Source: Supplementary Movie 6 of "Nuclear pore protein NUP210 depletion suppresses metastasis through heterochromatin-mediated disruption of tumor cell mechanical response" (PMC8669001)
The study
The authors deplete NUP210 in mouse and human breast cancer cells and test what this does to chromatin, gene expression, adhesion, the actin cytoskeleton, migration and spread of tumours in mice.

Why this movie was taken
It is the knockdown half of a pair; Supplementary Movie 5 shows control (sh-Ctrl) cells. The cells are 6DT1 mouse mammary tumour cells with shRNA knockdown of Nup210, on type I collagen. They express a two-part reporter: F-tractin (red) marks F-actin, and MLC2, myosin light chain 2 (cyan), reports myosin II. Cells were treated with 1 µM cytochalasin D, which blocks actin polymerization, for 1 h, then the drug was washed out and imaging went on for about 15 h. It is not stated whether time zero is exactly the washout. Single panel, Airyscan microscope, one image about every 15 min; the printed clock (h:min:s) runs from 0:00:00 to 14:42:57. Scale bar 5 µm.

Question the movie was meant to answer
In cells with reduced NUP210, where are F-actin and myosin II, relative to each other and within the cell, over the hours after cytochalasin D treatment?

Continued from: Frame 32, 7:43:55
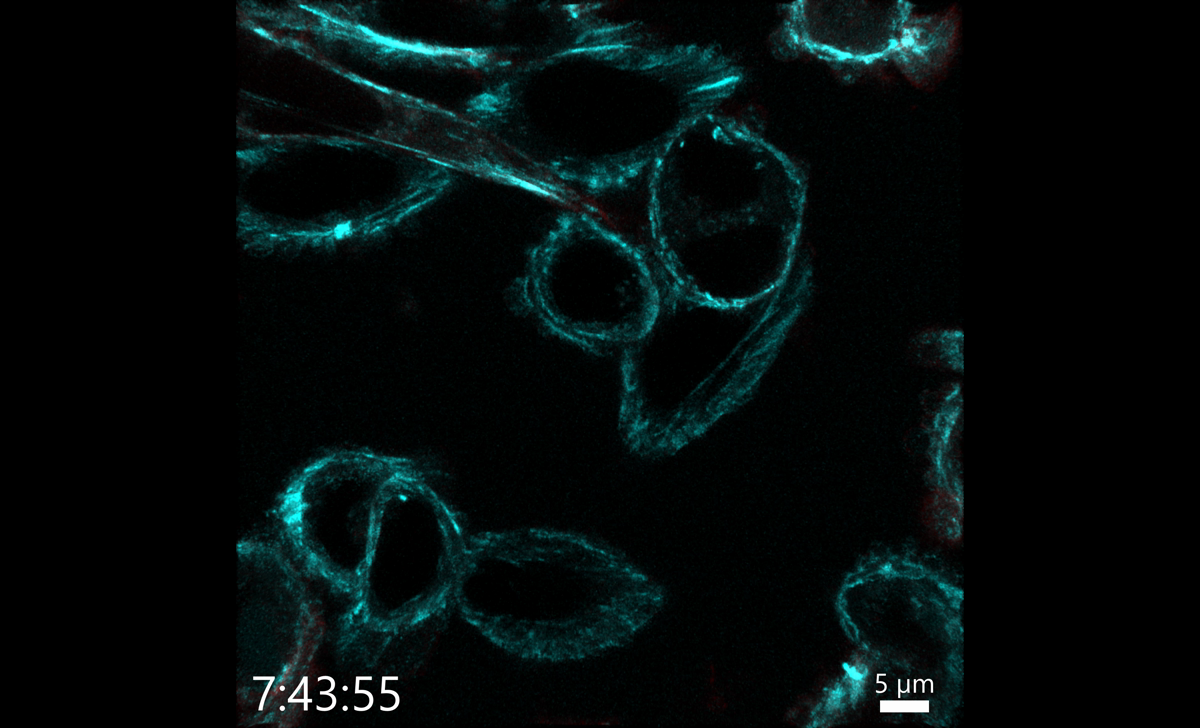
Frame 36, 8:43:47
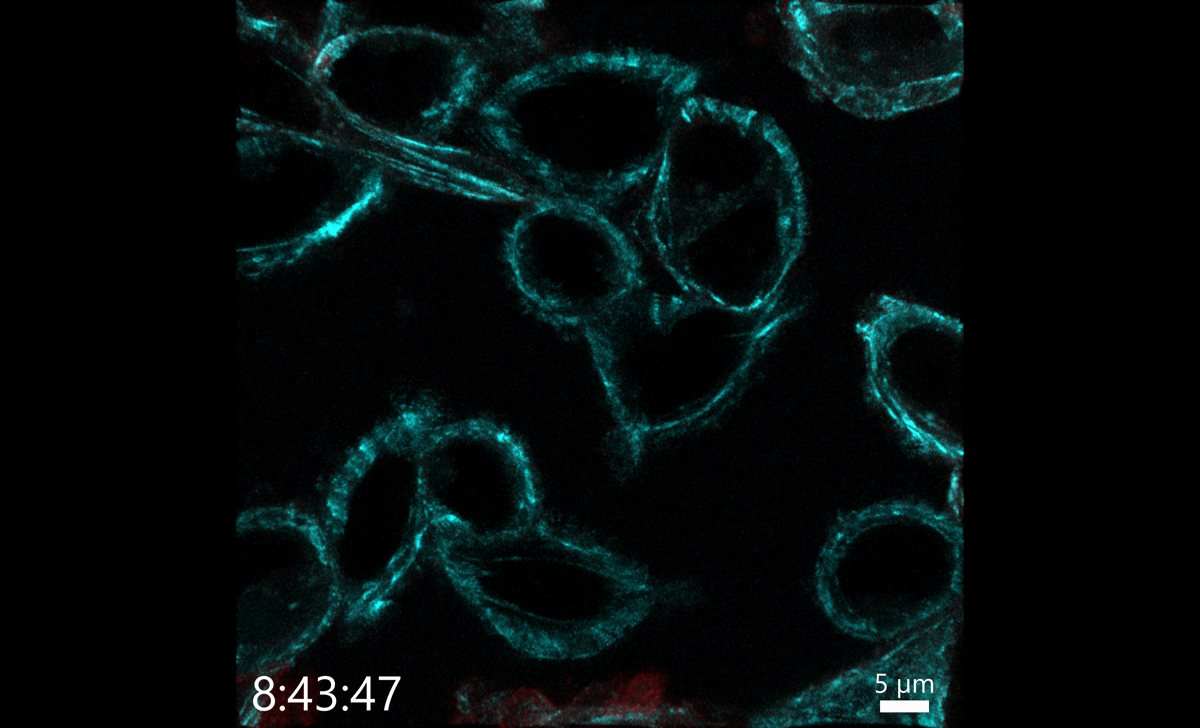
The knockdown cells stay attached to one another while their contacts rearrange quickly, and myosin II gathers mainly on free edges. In the lower-left pair, one cell becomes a hooked cap over the end of the other by 7:58, and by 8:13 the two share a straight border again. That border carries only a thin MLC2 line, while thick bundles line the outer cortex and a dense foot forms at the left cell's lower end. Lower tension at the contact than at the free edge would help hold such a pair together, though MLC2 amount is not a direct measure of force.

The long process pushes deeper between the small oval cell and the former teardrop until 8:13, then pulls back by 8:28; its myosin bundles later fan out behind the shortened tip. The crescent cell trades its broad oblique array for thin arcs strung between corners, probably its anchorage points. A cell entering below carries F-tractin-rich blebs outside its MLC2 cortex, so actin-rich, myosin-poor edges persist.

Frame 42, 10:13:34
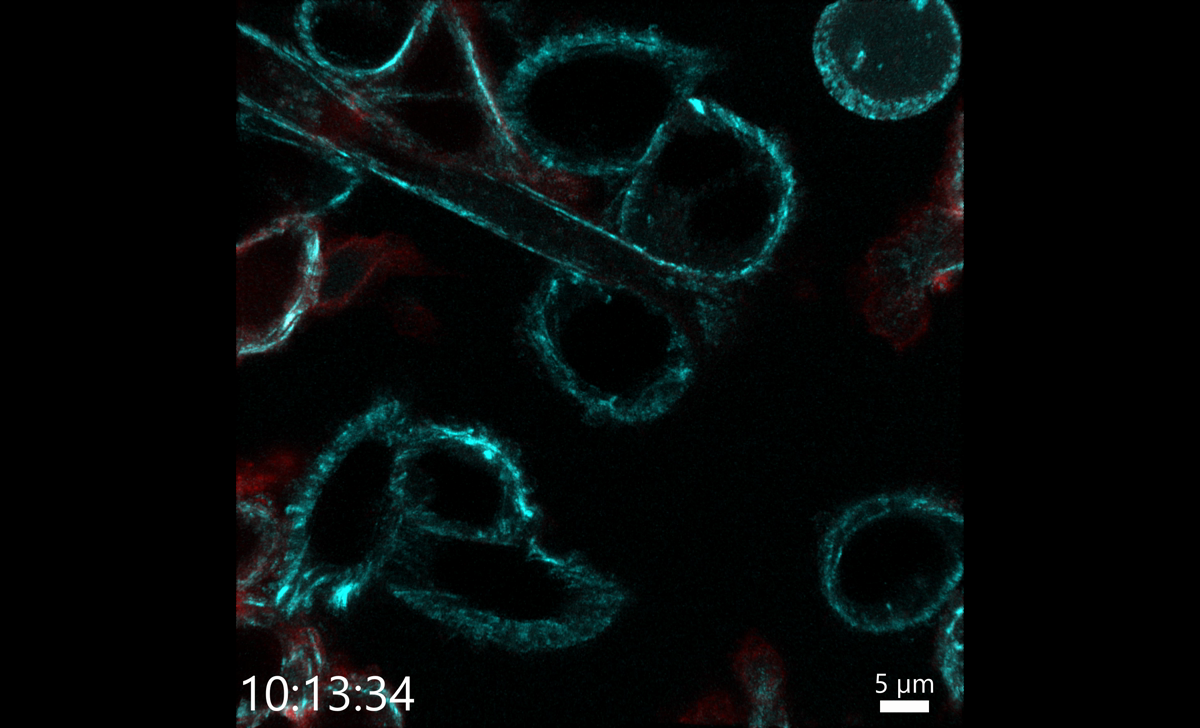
The knockdown cells turn a reversible probe into a broader, more persistent invasion between neighbours, with myosin II reinforcing its sides. The long process reaches the crescent cell's border by 8:58, is still there at 9:13 and withdraws by 9:28. It then returns much broader, is past the small oval cell by 9:58 and by 10:13 runs alongside the former teardrop, its MLC2 split into two taut flanking bundles. Adhesions along its length probably hold it while cortical tension keeps it narrow. Beside it, an F-tractin-rich, MLC2-poor tongue advances from 9:28 to 9:43, and by 9:58 it has been replaced by a cell with concave edges lined by MLC2 and F-tractin, another actin-first, myosin-later sequence.

The small oval cell shrinks by 9:58 and is then lost from view, probably displaced out of the plane, while the crescent cell loses its corners and rounds.

The upper-right cell, round for more than three hours with a darker centre, becomes by 9:58 a smooth circle with an even MLC2 cortex and diffuse MLC2 throughout. Mitotic rounding after nuclear envelope breakdown would fit, as would a plane missing the nucleus.

The lower-left group stays joined, its left cell gathering comb-like MLC2 bundles at its foot.

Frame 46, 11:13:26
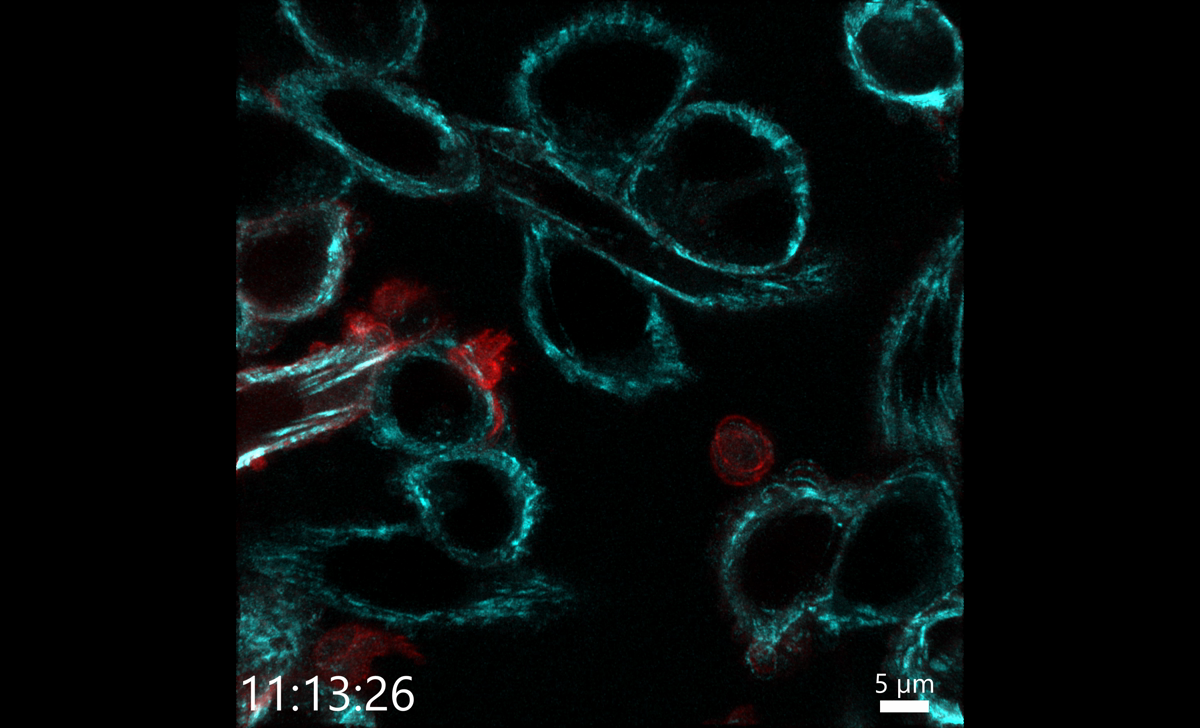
One knockdown cell divides, so myosin II can still assemble a working furrow. The smooth upper-right cell pinches by 10:28 into two rounded bodies joined by a dense MLC2 node, as expected of a contractile ring. The daughter left in view blebs briefly, and by 10:58 a dark, probably nuclear, centre has returned. This supports mitotic rounding over a missed focal plane.

In the lower-left group, the left cell stretches into a spindle beside an arriving strongly F-tractin-labelled cell, and by 10:43 a compact round cell sits in its place, probably the same cell after losing its foot. An F-tractin-rich, MLC2-poor lobe with fine spikes then caps it, probably from the labelled cell, whose thick MLC2 bundles lie behind. By 11:13 the lobe has collapsed into ruffles and blebs.

The long process fills with parallel MLC2 bundles, then thins and passes the former teardrop with a frayed, MLC2-striped tip. An oval cell now abuts its rear, so its owner may have squeezed through the gap.

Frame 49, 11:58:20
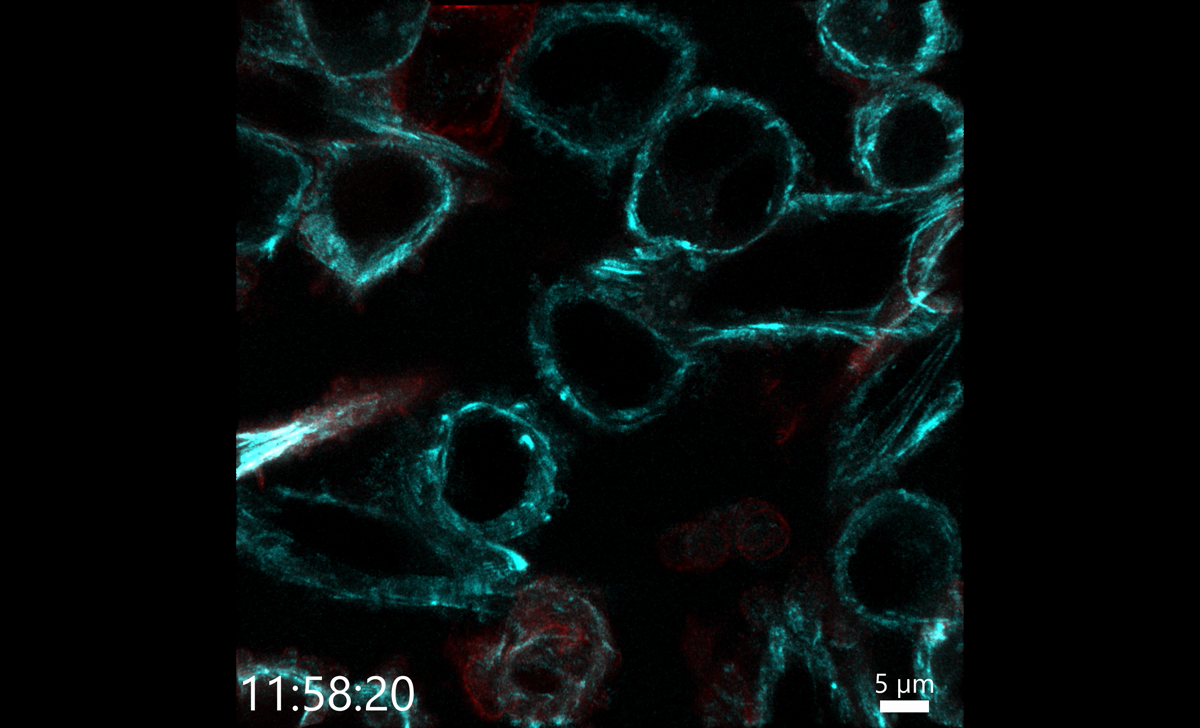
One knockdown cell completes its passage between neighbours, so myosin II and F-actin together can drive whole-body translocation through a tight gap. At 11:28 the long process still carries narrow dark regions, probably its nucleus being squeezed, beneath the former teardrop. By 11:43 the body has opened out beyond the gap, with comb-like MLC2 bundles at its trailing end and a taut MLC2 cable along its lower edge. This fits rear contraction following front anchorage, and makes the process's owner the cell that advanced, rather than the oval cell I noted at its rear.

The strongly labelled cell, its lobe gone, parts from the compact cell by 11:28. Its MLC2 bundles merge into a narrow shaft behind an F-tractin-rich tip.

At the upper right, a round cell with diffuse MLC2 appears beside the former furrow node and regains a dark centre and thick cortex by 11:58, probably the second daughter.

The compact pair slides past itself, leaving one MLC2 ring and a dense foot; the partner's fate is unresolved.

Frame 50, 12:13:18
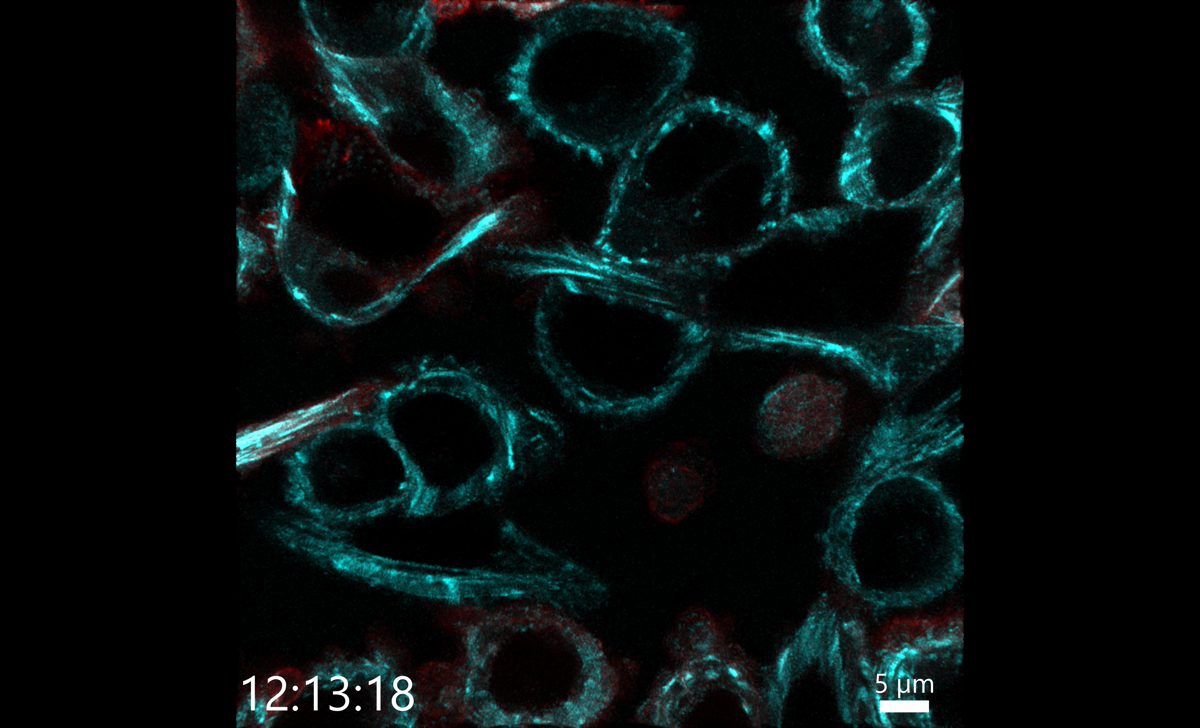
The knockdown cells keep switching between anchored, bundle-rich shapes and smooth, even cortices, with myosin II moving accordingly. The upper-left kite-shaped cell loses its V-shaped lower corner. Its base becomes a thin, rounded MLC2 cortex, while one thick MLC2 bundle runs to a new taper ending in an F-tractin haze. It probably released its lower anchorage and now pulls toward the other side.

The strongly labelled process narrows against the compact pair. Its F-tractin-rich, MLC2-poor tip shortens as MLC2 bundles reach almost to the end, consistent with myosin filling in behind a stalled front.

That pair again shows two MLC2 rings and a shared border, so the missing partner was probably out of plane.

The cell that passed between neighbours extends long parallel MLC2 bundles back into the gap, over the flattened top of the oval cell. This weakens my reading of a completed passage: its rear remains anchored or is re-extending.

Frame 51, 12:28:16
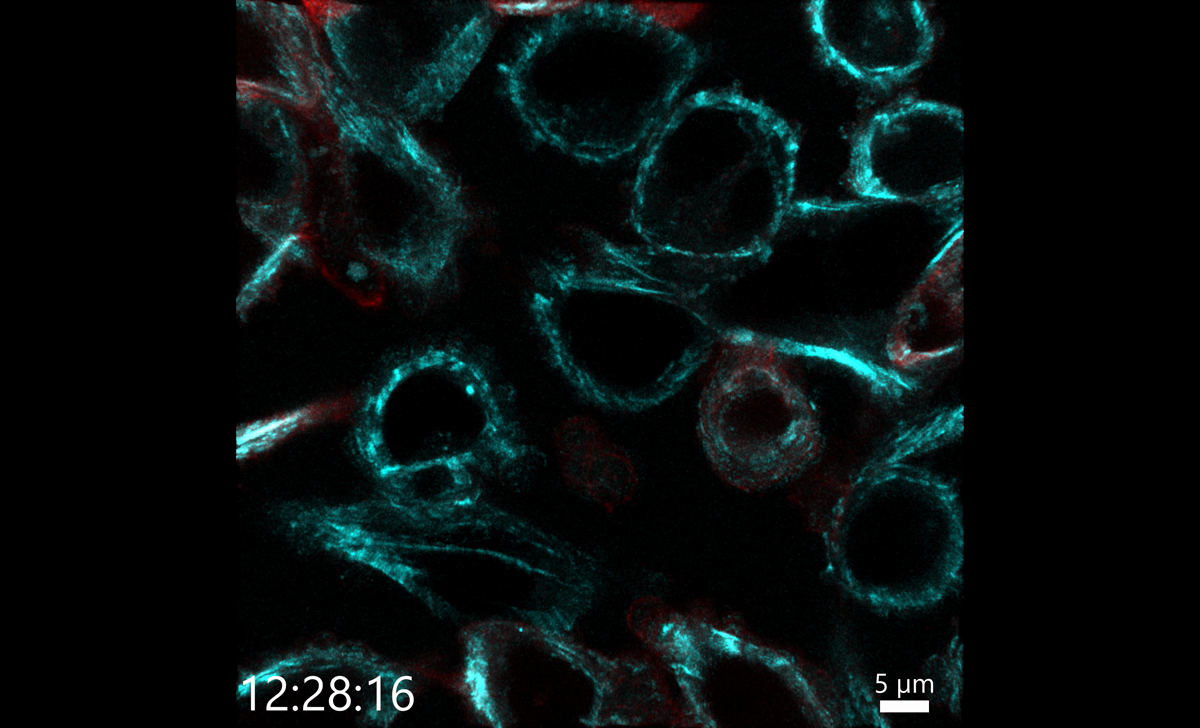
The knockdown cells mostly release footholds in this interval, and myosin II bundles disappear or shorten with them. The upper-left kite-shaped cell loses its thick MLC2-lined taper and rounded base, so it was not settling into a lasting pull as I suggested. An F-tractin-rich, MLC2-poor pocket remains there, perhaps a retracting remnant or a new edge, while a neighbour with diffuse MLC2 spreads beside it.

The strongly labelled process draws back from the compact pair, leaving a gap, yet keeps actin ahead of myosin at its tip. In the pair, one cell now shows only a small flattened profile beneath the other's straight MLC2 border, consistent with sliding partly out of plane.

The passing cell's rear bundles shorten and fray while the MLC2 cable along its lower edge thickens, favouring rear release over re-extension. Touching that cable, a previously uniform disc becomes a larger ring with a dark centre, probably a rounded cell sinking into the plane.

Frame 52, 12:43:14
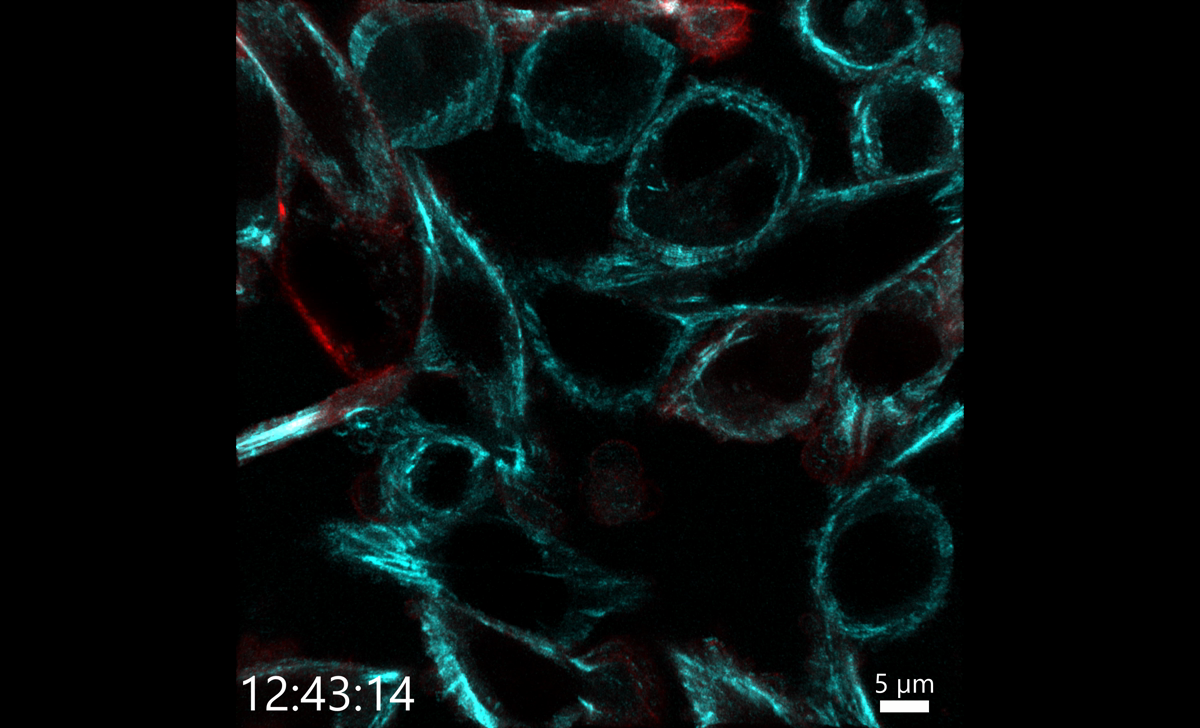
The knockdown cells swing back to anchoring and spreading, building myosin-lined edges within 15 min. At the upper left, the F-tractin-rich, MLC2-poor pocket has become the margin of a much broader cell, making it a new edge rather than the retracting remnant I considered. Beside it, a long, tapered cell, probably the neighbour with diffuse MLC2, reaches the compact pair. MLC2 cables line its flanks and gather in a dense foot at the contact, as expected once a front anchors and bears load. The strongly labelled process also re-extends an actin-rich tip toward the broad cell. Only one smaller ring is now clear in the pair.

The rounded cell under the passing cell spreads rather than merely sinking into the plane: it gains a corner with MLC2 bundles behind an F-tractin fringe and meets an enlarged neighbour along an MLC2-lined border. The passing cell's thick lower cable has thinned and its edge shifted upward, so that tension array was short-lived; the crowding neighbours may have displaced it.

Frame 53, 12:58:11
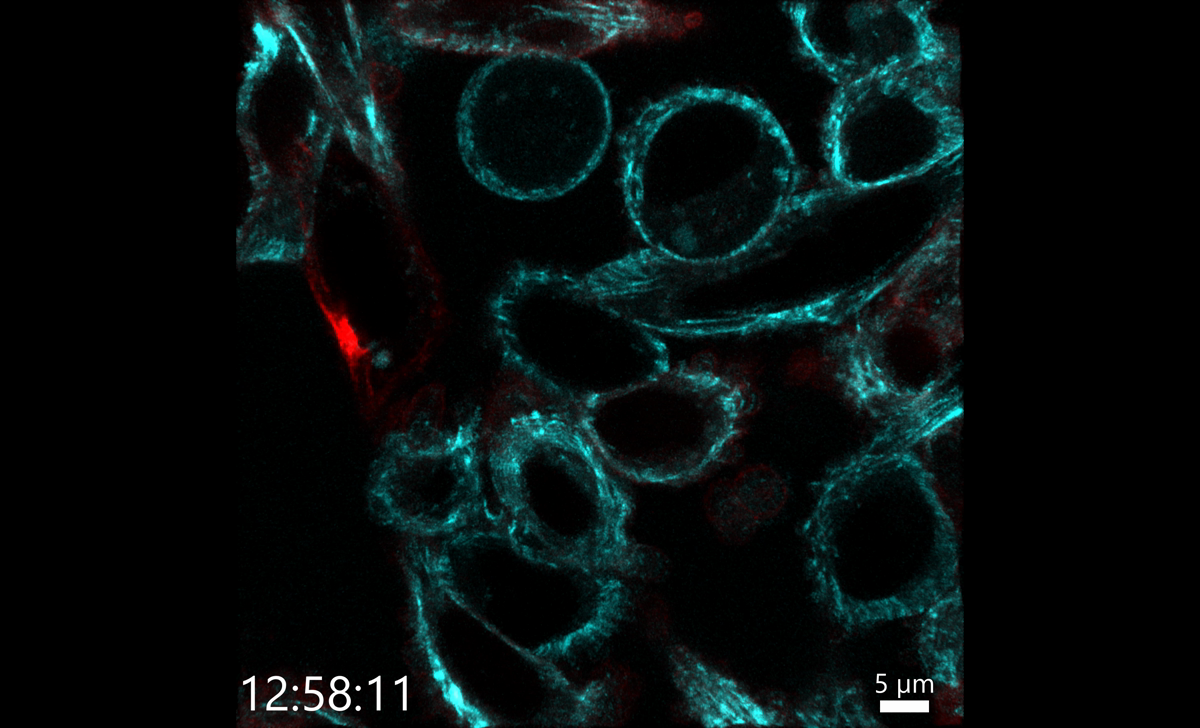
The knockdown cells give up the contacts they had just loaded and re-form others, with bodies relocating within 15 min. The long tapered cell is gone, and an oval with ladder-like MLC2 stripes now sits where its dense foot met the compact pair. Probably the body was drawn down to its anchored front, although a partner rising into the plane would look similar.

The strongly labelled process leaves view. The broad cell it approached narrows, its flank thickening into a dense F-tractin patch almost without MLC2, so this actin accumulates without matching myosin; it may be that cell's own or left from the process.

Under the passing cell, the spread cell loses its corner and right-hand contact, rounds with small blebs on the freed side, and presses against the oval neighbour. The passing cell's lower cable thickens again.

Above, one cell becomes a smooth disc with a thin, even MLC2 cortex and diffuse MLC2 inside, resembling the earlier cell before its furrow; mitotic rounding is likely but unproven.

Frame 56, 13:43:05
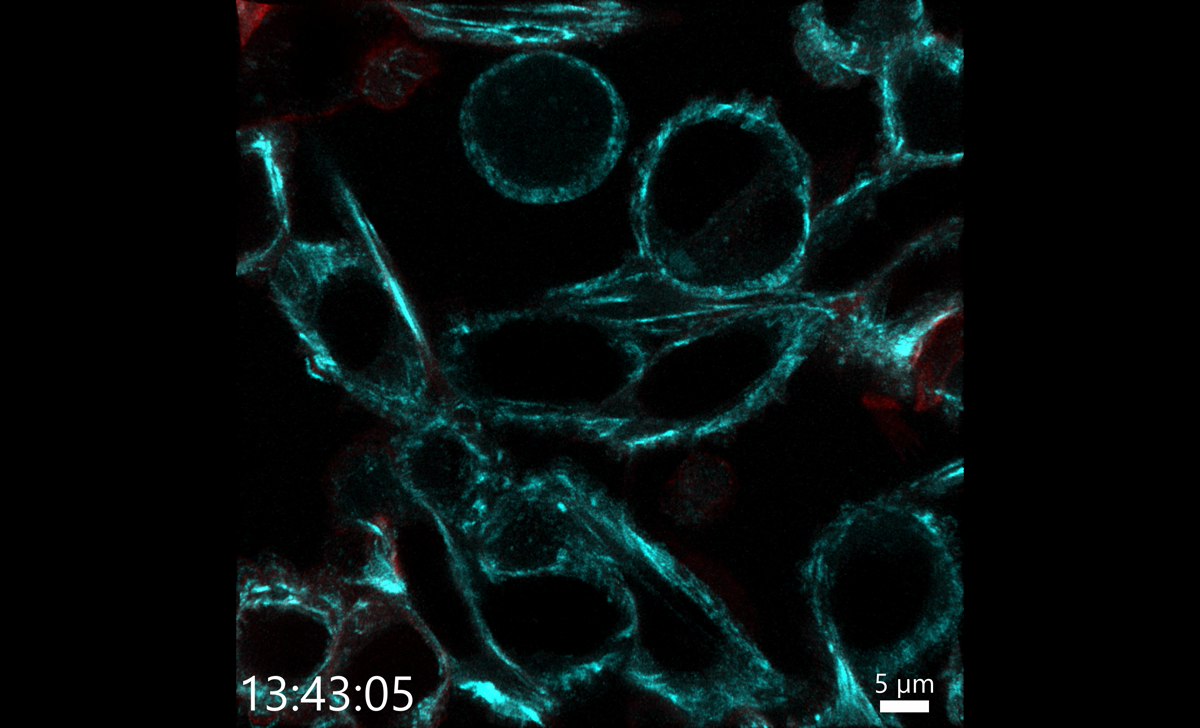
The knockdown cells load footholds, lose them and re-form contacts, with myosin II bundles tracking where they pull. Under the passing cell, the recently rounded cell stretches out by 13:28, with ladder-like MLC2 stripes at one end and a thick, dense MLC2 bar at the other. By 13:43 both are gone and it lies flattened against its oval neighbour, MLC2 bundles running mainly along the pair's outer edges. Release of an anchored end would explain this.

In the compact cluster, the striped oval opens into a spindle with long MLC2 bundles on its free flank. A small MLC2-lined bulge indents the cell below at 13:28, then broadens into a concave border, so neighbours are pressing on one another.

The F-tractin patch is gone by 13:13, and a cell at the upper left reaches the cluster beside a straight MLC2 cable.

The smooth disc has neither furrowed nor regained a dark centre after 45 min, compatible with mitosis but still unproven.

